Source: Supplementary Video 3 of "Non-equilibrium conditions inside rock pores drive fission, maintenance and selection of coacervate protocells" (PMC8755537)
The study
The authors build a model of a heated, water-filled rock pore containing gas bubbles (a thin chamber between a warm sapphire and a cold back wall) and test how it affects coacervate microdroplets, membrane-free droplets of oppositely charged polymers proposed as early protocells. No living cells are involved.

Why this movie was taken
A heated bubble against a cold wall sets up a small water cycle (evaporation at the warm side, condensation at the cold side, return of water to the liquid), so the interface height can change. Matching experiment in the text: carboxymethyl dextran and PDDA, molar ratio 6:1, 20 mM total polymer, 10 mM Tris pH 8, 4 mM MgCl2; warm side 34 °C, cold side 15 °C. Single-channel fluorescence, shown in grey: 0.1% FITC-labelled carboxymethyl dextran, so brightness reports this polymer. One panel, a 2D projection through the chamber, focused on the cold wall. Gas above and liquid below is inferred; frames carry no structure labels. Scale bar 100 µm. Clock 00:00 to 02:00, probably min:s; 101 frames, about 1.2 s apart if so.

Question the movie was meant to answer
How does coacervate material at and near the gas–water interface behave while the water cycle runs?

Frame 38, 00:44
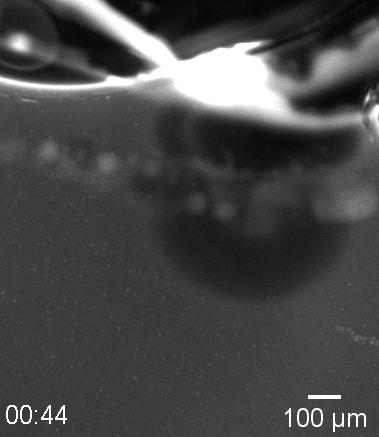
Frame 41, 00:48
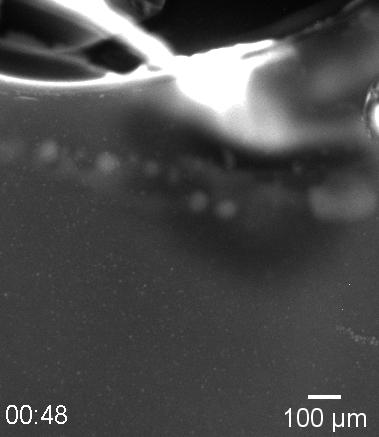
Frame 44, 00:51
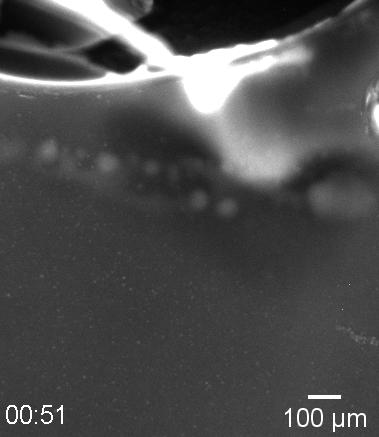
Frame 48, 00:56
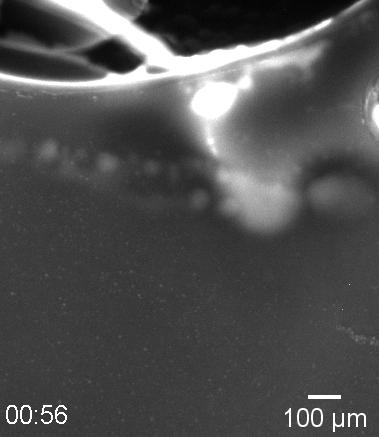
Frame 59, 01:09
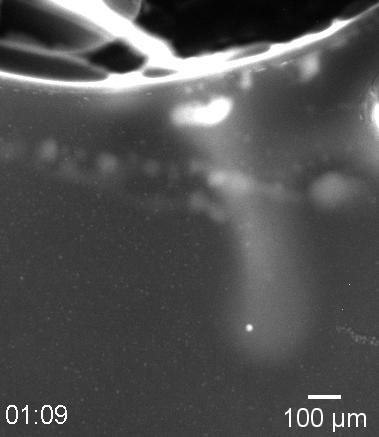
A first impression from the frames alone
One rewetted deposit splits into two products: a smooth dextran-rich stream and compact coacervate bodies. Frames: after the flood the same deposit yields a smooth, unresolved dextran plume (from frame 41) and a sharply bounded saturated body with a thread and beads (frames 46-52). The compact parts stay bounded while the diffuse part flows away and dims. Background: the mix is 6:1, so one polymer may be in excess. Inference: drying may strand complexed coacervate together with uncomplexed dextran and salt, and rewetting with nearly pure water may release the free dextran first. One wet-dry cycle would then change coacervate composition, which could matter for protocell selection. Alternatives are a plume of unresolved droplets or partial dissolution of the coacervate itself.

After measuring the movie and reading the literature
Rewetted polymer crust sheds haze and compact droplets
In the single flooding event filmed, a dried polymer crust in a model rock pore shed a smooth sinking haze of labelled dextran as well as compact pieces, but with only one polymer dyed the movie cannot show whether haze and pieces differ in make-up.

One thing cannot be tested here, and it is the heart of the idea: whether the two products differ in composition. Only dextran carries a dye, and the movie holds one flooding event.

What is seen is clear. The chamber has a crust of labelled polymer on its gas side. At frame 38 condensed water drops back in, and the crust is suddenly under liquid. Two kinds of material leave it, as the first reader said.

The first is a smooth haze. It starts at the dimmer right-hand lobe of the crust within a few seconds, before the bright piece detaches, then sinks at about 28 µm/s and thins out. Past its early head it raises brightness by about 40% without adding spots or texture, although the same test finds specks in ordinary liquid. Its front blurs, but so does the water puff, even faster, so blur says nothing firm about molecules against tiny droplets.

The second is compact. Two beads merge into one sharp droplet, which keeps most of its measured signal for about seven seconds and falls at about 47 µm/s. A larger body stays near the interface.

The reader's contrast needs correcting. The larger body stays bounded but fades: from frame 62 it loses at least 25% of its excess brightness while a hazy stem below it fades too. The bulk does not dim, so global bleaching is unlikely, but thinning or defocus may contribute. Two dark holes appear in it; they hardly move with the body, so I do not call them vacuoles. The compact piece may itself feed the haze, which fits partial dissolution as well as a separate free pool.

Is the haze richer in dextran? The recipe makes it plausible: carboxyls outnumber amines five to one, and heated interfaces gather polymer even where no coacervate forms. A smooth band beside droplets is also present in Supplementary Video 1 without a flooded crust, so two pools may exist before drying. I put it at about 40%.

None of three other movies shows a thick crust being flooded. The stills of one CM-Dex:pLys event show fragments but no bright plume, which counts against generality.

The paper prints this event in Fig. 4b, plume visible but unlabelled, and speaks of mixing, re-dissolution and fragmentation. Bulk wet-dry work on 1:1 coacervates found the start apparently restored on rehydration. What remains new is modest: a measured haze beside the fragments, and a fragment that goes on fading.

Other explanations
1. Partial dissolution or swelling of the coacervate alone, no separate free-dextran pool. FOR: body fades, stem fades in parallel. AGAINST: plume begins at the dimmer lobe before the body detaches; the bead loses little signal over about 7 s, though clipping hides losses before frame 60. About 25% as sole cause.
2. Plume of unresolved coacervate droplets of unchanged composition (fragmentation). FOR: sub-pixel droplets would look smooth; the early head is slightly rougher than background. AGAINST: no rise in spots or texture later. Edge blur cannot decide, since flow spreads the puff faster. About 15%.
3. Optical artefact: haze is out-of-focus material near the warm wall. FOR: focus is on the cold wall and depth is collapsed. AGAINST: it travels over 500 µm with a front and thins out. Under 5% for the event; defocus may still exaggerate smoothness.
4. Body fading by bleaching, thinning or defocus. AGAINST bleaching: bulk constant, one static blob 68 to 73, two others also brighten (73 to 92 and 62 to 83). These rises show local haze changes, so they are imperfect controls. Thinning and defocus are not excluded (edge gradient varies).
5. Sorting by density or flow depth only: bead 47 and plume 28 µm/s. Speed is not evidence of composition.

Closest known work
PMC8755537 (source; opened): same event, framed as mixing, re-dissolution and fragmentation. Left as new: only the measured description of plume versus compact pieces and the fading of the larger piece.
PMC7592044 (nearest other paper; opened in passages): drying and rehydration of PDADMA/PAA coacervates at 1:1 charge changes phases, and rehydration with an equal volume appeared to restore the start. Different: uniform bulk sample, balanced charge, no flow-separated products.
Not opened, abstracts only: PMC10847435, drying sessile droplet gives core-shell coacervates; PMC10275875, vacuoles in DNA droplets, a lead for the dark holes; PMC8588307, non-stoichiometric PDADMAC complexes at interfaces.

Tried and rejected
Mass balance: rejected, thousands of pixels clipped. Diffusion coefficient from edge blur: not accepted. Stream widening as a diffusion test: no growth over rows 215-315. Bulk tracking left and middle: 1-3 px peaks near noise; right, frames 50-64, dominated by the bead. Segmentation in a check failed on several frames. My first figure for body loss (-36% from frame 50) is withdrawn because early masks included stem; -25% from frame 62 is kept. Dark holes as vacuoles: not claimed, since they barely move with the body. Bead speed as evidence of composition: rejected. Searches for the pore-bubble predecessor papers found nothing useful.

